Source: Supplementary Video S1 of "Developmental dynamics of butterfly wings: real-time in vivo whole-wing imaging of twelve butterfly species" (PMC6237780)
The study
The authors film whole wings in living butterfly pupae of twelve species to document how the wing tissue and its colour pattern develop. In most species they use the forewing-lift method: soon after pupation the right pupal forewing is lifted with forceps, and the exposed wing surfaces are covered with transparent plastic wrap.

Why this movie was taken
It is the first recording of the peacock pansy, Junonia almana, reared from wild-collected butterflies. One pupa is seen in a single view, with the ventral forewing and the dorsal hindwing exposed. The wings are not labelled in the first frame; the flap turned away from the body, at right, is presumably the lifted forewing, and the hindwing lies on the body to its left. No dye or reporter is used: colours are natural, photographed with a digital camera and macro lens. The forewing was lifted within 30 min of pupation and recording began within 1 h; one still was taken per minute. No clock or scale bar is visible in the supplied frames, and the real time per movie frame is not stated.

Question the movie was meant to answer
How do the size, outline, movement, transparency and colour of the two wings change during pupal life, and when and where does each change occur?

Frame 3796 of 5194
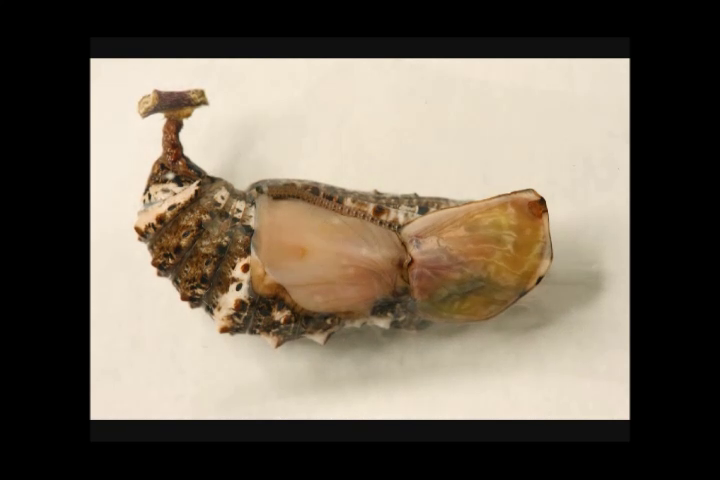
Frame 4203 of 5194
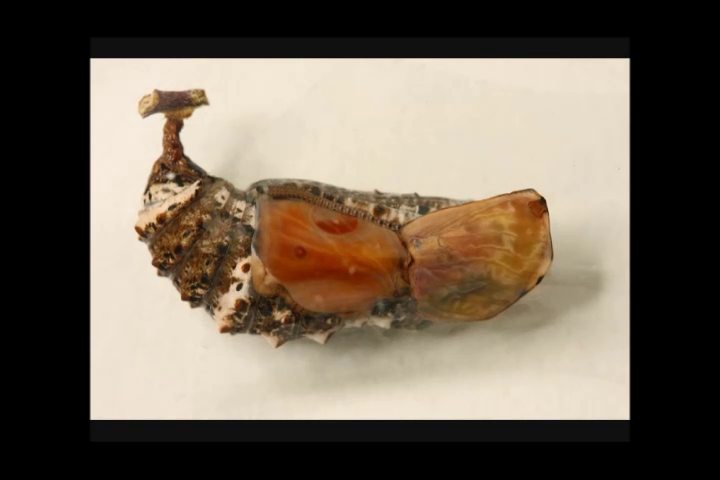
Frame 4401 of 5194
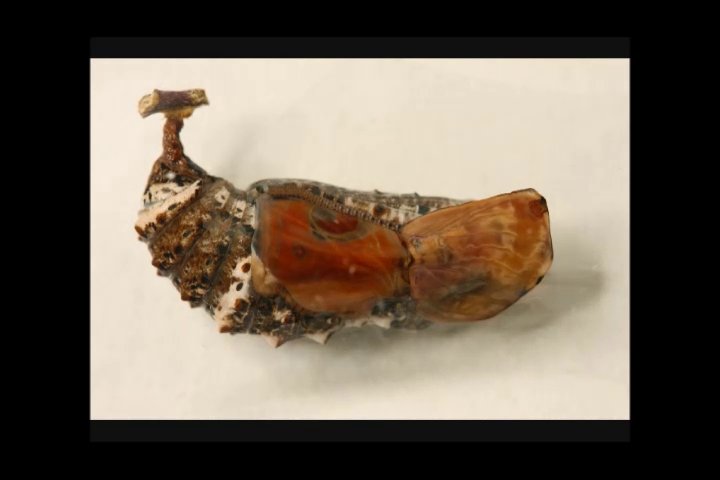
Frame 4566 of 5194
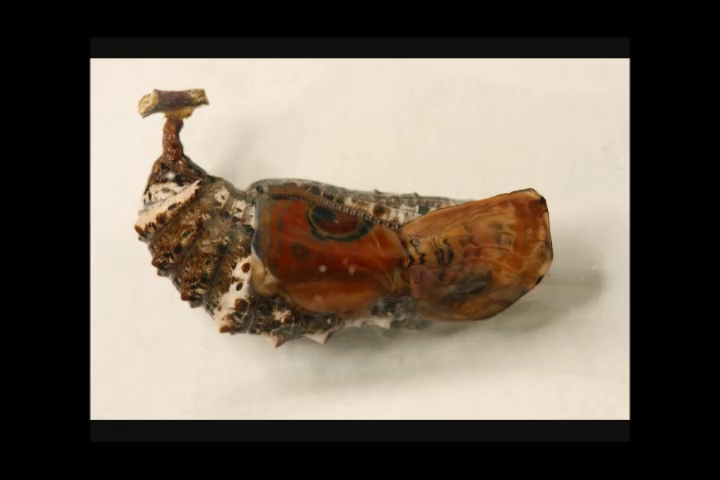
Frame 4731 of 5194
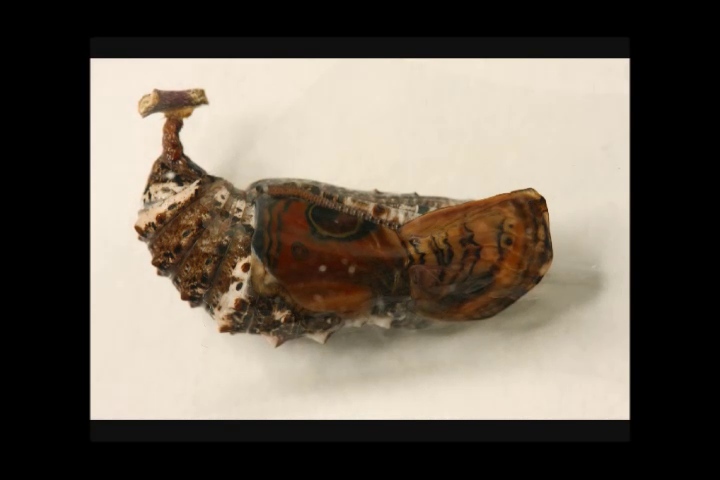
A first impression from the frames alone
The two hindwing eyespots swap order: the small one reddens first, but the large one blackens first. At 3796 only the small eyespot is coloured and at 3857 it is more advanced than the faint large patch. Yet dark pigment is already building around the large eyespot at 4401 while the small one has only a faint halo. If each eyespot simply ran one schedule with a delay, the leader should stay the leader. The reversal suggests the red and black programmes are timed separately, perhaps by local scale maturity for one and by eyespot size or signal strength for the other. The notes mention each order but not the reversal.

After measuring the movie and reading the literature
Small eyespot reddens first; no clear black swap
In the two peacock pansy pupae measured, the small hindwing eyespot reddened before the large one, but darkening began in both eyespots at nearly the same time, and the large one mainly looked first because its rings became much darker.

What is missing comes first. Black pigment was not separated from deepening red pigment, and nothing here tests scale maturity or signal strength. At fixed darkness or contrast the first reader's large-first impression is reproduced in both pupae. My reading rests on onset and on curves scaled to each region's final level.

Red. The small eyespot reddens first in 2 of 2 pupae. In S1 half-maximum is at frame 3915, against 3946 and 4012 for the two ends of the large crescent. In S2 it is 4128 against 4198 and 4224; the earliest S2 onset lead, 10 frames, is within my resolution. The source paper already reports this order and numbers it in Fig. 1b.

Black. Red-channel darkening passes +0.06 in the small ring and the earliest large region almost together in 2 of 2 pupae: 4282 and 4280 in S1, 4343 and 4344 in S2. At half of each region's own rise, one of six large regions leads the small ring in S1 (4377 against 4446), three tie and two lag. In S2 none of five leads (small 4474; large 4522 or later), although the end level there is not a plateau. So a change of leader between the whole eyespots is not shown.

Against this reading: at +0.15 the earliest large region leads by about 30 frames in each pupa (4332 against 4362; 4440 against 4469). At +0.25 in S1 the large inner, left and bottom rings pass at 4429, the small ring at 4465. At +0.03 contrast the earliest large region leads by 34 frames in S1 and 21-36 in S2. The S1 lower-left patch leads under every measure of half-rise.

Why I still prefer contrast. In S1 the small ring ends with contrast 0.13 and the large regions with 0.19-0.41, so a fixed visibility limit favours the large eyespot. Blurring the large eyespot removes its early peak advantage (4303-4348) but not the later one. Black also starts in patches, so the eye picks the earliest. Patchy starts that spread are known in J. orithya (PMC3931798). The small halo is visible by about 4339-4366, before the cited 4401. A third pupa, Fig. 1c, judged by eye, does not show the large eyespot clearly first.

Conclusion. Small-first red is real and already in the source paper. The swap is unproven and mostly a matter of final darkness; a local reversal in one patch of one pupa is not excluded. Separate red and black pigment pathways are already the paper's explanation for red before black, and these two pupae add no test of it.

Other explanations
1) True reversal, with parts of the large eyespot blackening earlier or faster (about 12%). For: S1 lower-left patch, about 70 frames ahead at half-rise; fixed-depth and fixed-contrast measures in 2 of 2 pupae. Against: tied onset in 2 of 2; 0 of 5 regions lead at half-rise in S2.

2) The small eyespot leads in both pigments (about 10%). For: S2 half-rise 4474 against 4522 or later; small leads most non-earliest large regions at onset. Against: no onset lead over the earliest large region in either pupa; S1 patch; S2 has no plateau; red deepening adds to early density in the small ring.

3) The red lead shrinks before black (about 8%). Earliest-to-earliest lead goes from 28 to -2 frames in S1 but only from 10 to 1 in S2, which is within resolution. Over all regions, small leads at onset overlap between colours (S1 red 28-58, black -2 to 50; S2 red 10-42, black 1-36). Not established.

4) Drift, exposure or splices: unlikely. Steady background in both movies, smooth curves, negligible drift in S2; S1 drift not quantified, with a small step near 4200.

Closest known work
Nearest: PMC6237780 (source, opened): same pupae; reports posterior-to-anterior red, black order within the large eyespot and light-to-dark order. Left as new here: only the timing measurement of black in the small eyespot against the large one, in two pupae.

PMC3931798 (J. orithya 2014, opened in passages): red rings first; black starts at a single location and in patches, then spreads; red and black signals inferred to differ. The passages read do not compare large with small eyespots.

PMC3368778 (J. almana adult-pattern model 2012, opened in passages): sequential ring signals and major/minor differences; no pigment timing in the passages read.

PMC4815134 (Vanessa cardui transcriptome, search listing only, not opened): gene expression during colour pattern development.

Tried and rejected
- Fixed darkness and fixed ring-minus-flank contrast: these reproduce large-first in both pupae, but scale with final darkness; reported as evidence against my reading, not discarded.
- Blurring the large eyespot (sigma 3 px): its peak is 0.7-0.9 times the small-ring maximum at 4303-4348 and 1.1-1.4 times it at 4402-4600. Thus blur removes the large eyespot's early advantage, but not its later one. This corrects the ratio in my first version.
- Hue decline: used only for the small ring; it cannot rank the eyespots.
- S2 small ring against its left flank: final contrast near zero, so its scaled times are meaningless.
- Compression of the red lead before black: weakened after rechecking, as the leads overlap between colours.
- S3: no matched pair.
- Literature searches: no large/small swap in the listings seen; weak evidence of absence.
- Not run: ommochrome-corrected melanin trace; S1 drift tracking; gene expression.

